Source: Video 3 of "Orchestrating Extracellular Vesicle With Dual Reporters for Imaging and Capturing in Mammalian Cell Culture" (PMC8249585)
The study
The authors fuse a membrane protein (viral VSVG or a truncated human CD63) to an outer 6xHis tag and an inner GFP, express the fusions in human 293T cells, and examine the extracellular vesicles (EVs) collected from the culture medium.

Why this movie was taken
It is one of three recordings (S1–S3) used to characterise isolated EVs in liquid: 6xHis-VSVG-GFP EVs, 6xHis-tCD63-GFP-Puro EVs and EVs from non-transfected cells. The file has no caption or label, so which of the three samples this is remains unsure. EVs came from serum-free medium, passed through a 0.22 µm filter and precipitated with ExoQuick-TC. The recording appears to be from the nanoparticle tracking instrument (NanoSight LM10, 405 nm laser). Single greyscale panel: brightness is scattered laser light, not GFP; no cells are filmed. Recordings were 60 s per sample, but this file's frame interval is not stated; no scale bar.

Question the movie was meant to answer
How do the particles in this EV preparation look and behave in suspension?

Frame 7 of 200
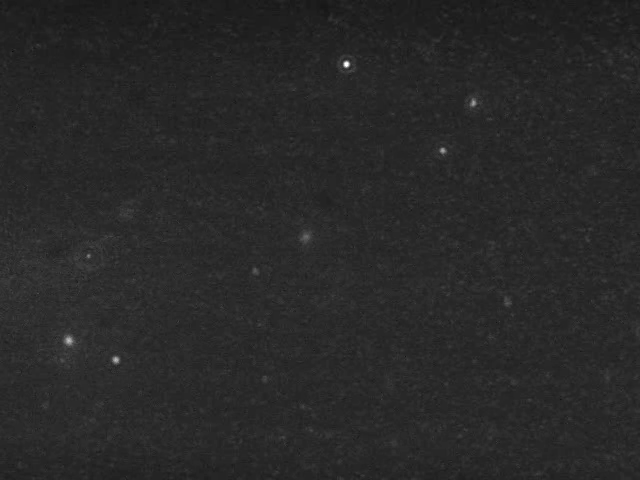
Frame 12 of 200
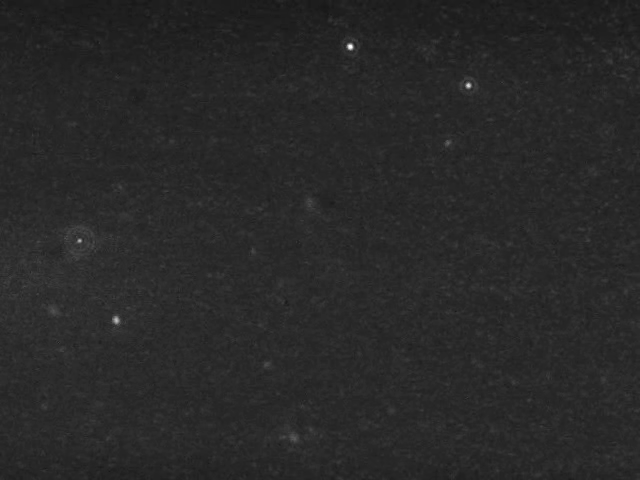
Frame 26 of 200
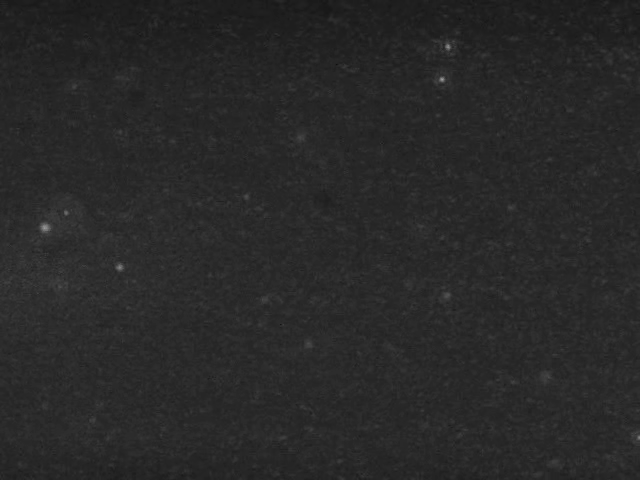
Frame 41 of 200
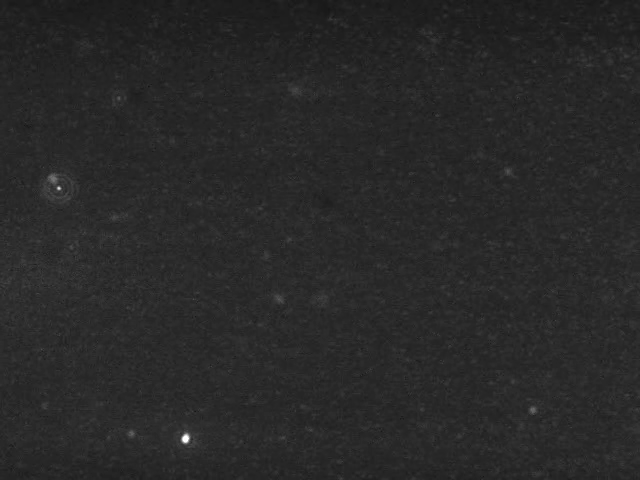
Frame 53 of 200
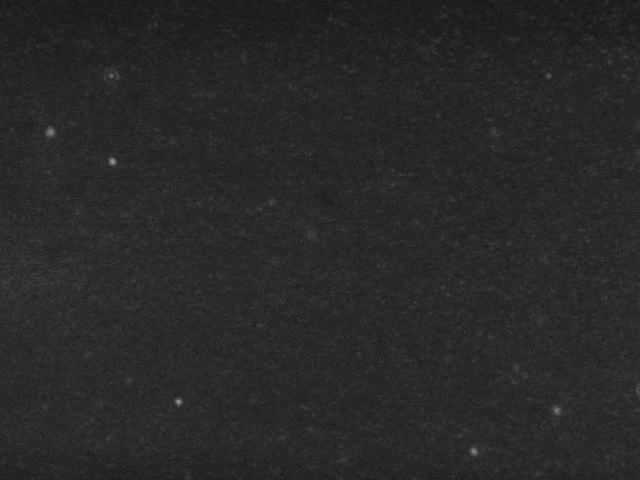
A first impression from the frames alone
Defocus appearance may sort particles by speed: ringed slowest, compact intermediate, some soft spots fastest. Seen: the two persistent ringed particles, far apart in place and time, advance at similar rates, roughly half to two-thirds that of the lone compact particle. Some soft mid-field spots (frames 6-29) and the late broad glow (188-200) seem to advance faster than compact ones. Known optics: spherical aberration can give rings on one side of focus and a smooth blur on the other. Inference: the three appearances may sample three depths of one sheared flow. The notes found that rings alone do not predict speed; adding the smooth-blur side may explain more. If so, drift subtraction using a single mean velocity would bias sizes, and the video itself carries depth information.

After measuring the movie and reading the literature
Ringed vesicle specks drift slowest, soft ones fastest
In three recordings of drifting vesicle preparations, 20 of 22 specks with diffraction rings travelled slower, and 35 of 43 soft blurred specks faster, than the typical sharp speck, probably because focus blur shows how deep each speck lies in liquid moving at different speeds at different depths.

The test that would settle the cause, a bead focus stack giving each particle's signed depth, cannot be run from these files. A substitute, asking whether one particle changes speed as its own appearance changes, gave no support (0.26, 0.27, -0.33), though appearances hardly changed in two movies.

What is seen is firm. The vesicle preparations are not merely jiggling: they are carried up the field at a mean 3.1-4.1 pixels per frame. How fast a speck is carried depends on how it looks. Of ringed specks, 20 of 22 are slower than their movie's median compact speck; of soft specks, 35 of 43 are faster. Median order is the same in 3 of 3 movies. In Video3 alone there are only four soft particles and the soft step is weak. Core width correlates with speed at 0.71, 0.73 and 0.66. Inside the compact class this trend remains only in Video3, so the companions support a sorting by class more than a fine depth scale.

It is not a tracking fault: spots injected with real ringed profiles return their true speeds, 1.98 for 1.97 and 3.99 for 4.00, and compact and soft ones do too. It is not motion blur, position or time. Total light does not reliably predict speed, and width still does when light is held fixed. A size effect is less well excluded, since bright cores are clipped and one tracker setting linked step size to speed in Video3.

The best explanation is optical and hydrodynamic, not biological: a slab of liquid moving at different speeds at different depths, with rings on one side of focus and blur on the other. A protocol paper for this instrument family shows just those two appearances at opposite stage heights. Depth, the driver of flow and any wall remain inferred.

The consequence is measurable but its effect on sizing is untested: with one mean drift removed, squared displacement at ten frames is 1.6 to 2.4 times larger along the flow than across it.

The paper reports 'typical Brownian motion' without quantitative analysis, and Figure 4 shows size curves and stills. Reading flow from calibrated rings is known, as is convection in particle tracking. What is left as new is the counted speed sorting in ordinary vesicle sizing videos: a new case of a known kind.

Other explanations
1. Tracking bias by spot shape. Against: injected shapes, including true ringed profiles, return their true speeds; order kept with three starting speeds. About 0.02.
2. Motion blur widening fast particles. Against: width across the drift works as well. About 0.01.
3. Lateral shear or drift changing in time. Against: partial correlations 0.50, 0.70, 0.69 given x, y and time at the default setting; ringed on both flanks. About 0.04 as sole cause.
4. Size or brightness sorting (settling, radiation pressure). Against: no reliable relation of speed to flux or peak; across-flow step variance vs width -0.05, 0.16, -0.07. For, weakly: Video3 flux vs speed -0.27, p=0.07; Video2 flux vs width 0.34, p=0.009; with one tracker setting Video3 step variance vs speed was 0.47, p=0.001, and vs width 0.25. Clipping at 255 makes flux imperfect. About 0.10.
5. Repeat counting. Fragments were merged automatically; one probable double remains in Video3. Cannot explain all three movies. About 0.02.
6. Depth shear, but soft spots merely further on the same side of focus. Does not fit compact being intermediate, but is untested without a focus scan.

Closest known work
Nearest: PMC3760643 (opened), EV tracking protocol on NS500/LM10. Same: blur at one stage height, diffraction rings at the other; says drift should not occur and signals a fault (bubble, leak). Differs: passages read do not link appearance to drift speed.

PMC8478152 (opened): laser-induced convection shifts NTA sizes. Differs: motion along depth shortens residence; in-plane drift treated as one subtractable value.

PMC4557086, PMC5589773 (opened): rings of deliberately defocused tracers give 3D flow in microchannels. Same principle; differs in calibrated fluorescent tracers.

PMC4630642 (opened): ring radius calibrated to depth; no flow.

PMC7699299 (opened): LM10 sizing accuracy; PMC11477862 (opened): no match to my terms.

Left as new: appearance classes sorting drift speed in uncalibrated, routine EV sizing videos, with a count.

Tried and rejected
Against or inconclusive:
- Within-particle change of width vs speed: 0.26, 0.27, -0.33.
- Width vs speed inside compact class: fails in Videos 1 and 2.
- Ring radius as finer depth gauge: -0.36, p=0.10.
- Light at 9-17 px as ring score: -0.57 in Video3 but -0.16 and -0.24 in Videos 1 and 2.
- Step variance vs speed: setting-dependent in Video3, 0.15 to 0.47.
- Unmerged tracks counted the same ringed particle several times; replaced by merged particles.
- Video2 cores over 6.5 px were excluded from the merged test because an overexposed object near x=300 gave false wide cores. With them left in, unmerged rho was 0.38.
- A check's ringed injection lost its ringed label; repeated in a check.

